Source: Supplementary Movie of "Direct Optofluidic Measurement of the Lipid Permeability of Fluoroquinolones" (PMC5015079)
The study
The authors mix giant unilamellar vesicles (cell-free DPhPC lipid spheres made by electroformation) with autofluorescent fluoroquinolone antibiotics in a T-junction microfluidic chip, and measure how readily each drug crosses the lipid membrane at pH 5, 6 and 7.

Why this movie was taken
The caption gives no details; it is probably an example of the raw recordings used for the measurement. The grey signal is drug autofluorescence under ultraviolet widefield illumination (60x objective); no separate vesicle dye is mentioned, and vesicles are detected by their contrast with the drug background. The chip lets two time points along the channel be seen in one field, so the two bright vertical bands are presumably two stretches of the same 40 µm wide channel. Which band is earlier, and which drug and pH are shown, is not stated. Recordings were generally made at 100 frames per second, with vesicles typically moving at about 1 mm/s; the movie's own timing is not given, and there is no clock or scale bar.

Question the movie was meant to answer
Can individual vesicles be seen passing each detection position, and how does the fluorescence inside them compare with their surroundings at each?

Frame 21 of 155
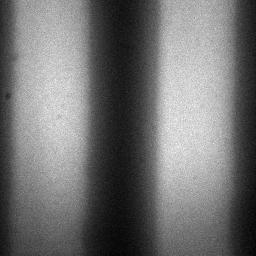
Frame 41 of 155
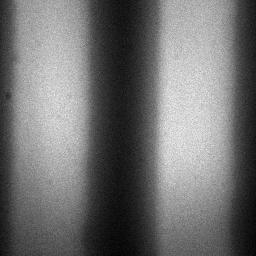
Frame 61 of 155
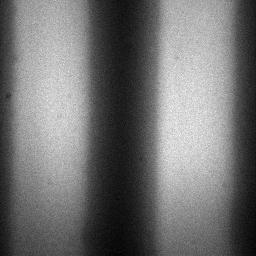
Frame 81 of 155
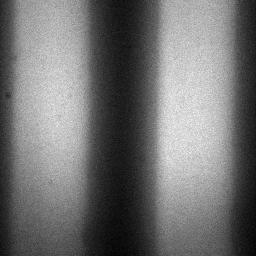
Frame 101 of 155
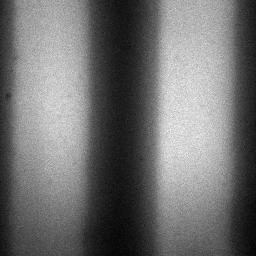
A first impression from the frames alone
Four probable vesicle pairs lose a nearly constant fraction of their deficit; larger vesicles being slower may hide the expected size effect. Measured in the notes: deficits are about 36, 33, 36 and 46% in one stretch and 17, 13, 16 and 21% in the other, leaving roughly 40-48% in each pair although diameters run from 20 to 28 µm. For membrane-limited entry, the remaining deficit should follow exp(-3Pt/R), so the 28 µm vesicle should lag. But it also moves more slowly (about 9.7-10 against about 11 µm per frame), so it spends longer in drug. Scaling from the 20 µm vesicle (about 41% left), radius alone predicts about 53% left at 28 µm; including the longer travel time predicts about 48%, against 46% observed. Four pairs cannot separate this compensation from a size-independent optical factor between the stretches, such as depth, focus or stray light. That ambiguity bears directly on whether the movie shows uptake. Pair identity is itself an inference.

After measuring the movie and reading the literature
Big and small vesicles fill by similar fractions
In four of four size-matched pairs of lipid vesicles, roughly half or more of the darkness is gone at the second viewing point whatever the size, but four pairs cannot say why; the paper's plots support real drug entry, with slower travel of large vesicles as a partial reason for the weak size effect.

Two limits first. The movie cannot decide between the explanations, and the decisive tests, an impermeant dye and each vesicle's own transit time, are not available.

The vesicles look dark because they initially hold less drug than the fluid around them. The supplement identifies pefloxacin at pH 6, with the left band at time zero and the right about 9 s later. Uptake is the movie's stated point.

The first reader's numbers hold. In 4 of 4 pairs 41-48% of the deficit remains, at radii of 10 to 14 µm. The film is assembled from clips, so pairs are inferred; exchanging the partners of pairs 2 and 3 fits size and speed equally well and widens the range to 37-48%.

Membrane-limited entry would make the single large vesicle lag. It also travels about 10% slower. From the other three, radius alone predicts 54-55% left and radius plus speed 51%; 45-48% is seen, depending on brightness correction. A constant fraction predicts 44%. Which of the last two models fits the set of four better reverses with that correction. So both survive, as the reader said.

The published plots help with the optical alternative. A fixed factor between the stretches would give one ratio for all conditions. Read by eye, the fraction left instead runs from about 0.8 to 0.41 with drug, pH and time, and falls with time for pefloxacin at pH 5. Optics alone therefore fails, assuming comparable viewing positions; a small optical part is not excluded, since the deficit drifts with image height.

They split on size. The movie's speed-size relation, extrapolated, predicts a log slope of -0.36 to -0.50. Five of 12 panels read, three of them enrofloxacin, lie at -0.41 to -0.65, consistent with membrane entry plus speed. Seven of 12, and Fig S1, are flatter. Reading errors are large, but Fig S1 shows about 52% left at 9 µm where 40% is predicted. The cause of this flatness is untested.

One point remains to check. The authors' formula uses a difference of deficits. Applied to Fig S1 at constant time it yields permeability rising with about R to the power 2.3, spanning much of the published pH 6 histogram. Real transit times would reduce this, and the original derivation was not accessible.

Seen: deficits, speeds, cuts, plotted points. Inferred: pairing, extrapolated speed, compensation. The main result, uptake, is already in the source paper; the size remark is a modest, unproven addition.

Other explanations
1. Fixed optical factor as sole cause: about 3%. For: similar fractions in 4 of 4 pairs. Against: plotted fractions run from about 0.8 to 0.41 with drug, pH and time. Caveat: panels may use different viewing positions. A small optical part remains possible: measured deficit drifts with image height (rises downward in the first stretch, falls as vesicles move up in the second; 8 of 8 passes by sign, some weak).
2. An added size-related effect (permeability rising with R, or a non-drug floor in the contrast): about 30%. For: 7 of 12 panels and Fig S1 flatter than speed predicts. Against: 5 of 12 fit without it; hand readings; noisy small radii and a t = 0 line extrapolated below 12 µm.
3. Membrane-limited entry at equal transit time (slope -1): about 5%. Against: 0 of 12 panels reach -0.66 or steeper; radius alone gives the worst fit of the four pairs.
4. At least one wrong pair: about 40%. For: clips are cut and the 2-3 swap fits equally well. Against: clip order favours the listed pairs. Either pairing leaves less than half in 4 of 4.

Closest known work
Nearest: PMC5015079 (source, opened), which reports the uptake for 303 vesicles in this condition, with speed and radius per vesicle; what is left is the remark that the fraction left depends weakly on size and what that does to P. PMC9620405 (keyword passages): K+ permeability from r/3 in single giant vesicles; no flow-transit effect in passages read. PMC9279353 (keyword passages): proton flux with radius measured; different permeant. PMC6404476 (keyword passages): trapped vesicles lysed by peptide; different process. The founding paper (Lab Chip 2014, ref 4), which holds the derivation and the claim that P is independent of velocity, and JACS 2015 were not found in the collection and were not read, so absence from print cannot be claimed.

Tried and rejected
First fit mis-located A1 and A3 (residual over 40 px); redone (residual at most 0.3 px). Camera offset as cause: rejected. Image-height mismatch as cause: same-height windows leave the ratios within about 0.015. Uptake within one pass: rejected, the drift follows image height. Stage drift: walls stay within about 0.1 px for most clips; the A4 clip's left walls shift 0.2-0.3 px, where the large vesicle is present. My first submission called about 7 of 8 panels size-independent; re-reading gives 5 of those 8 within 0.2 of zero, and three of the four enrofloxacin panels added since show a size effect, so the claim is narrowed. It also gave wrong pairing only 15%.

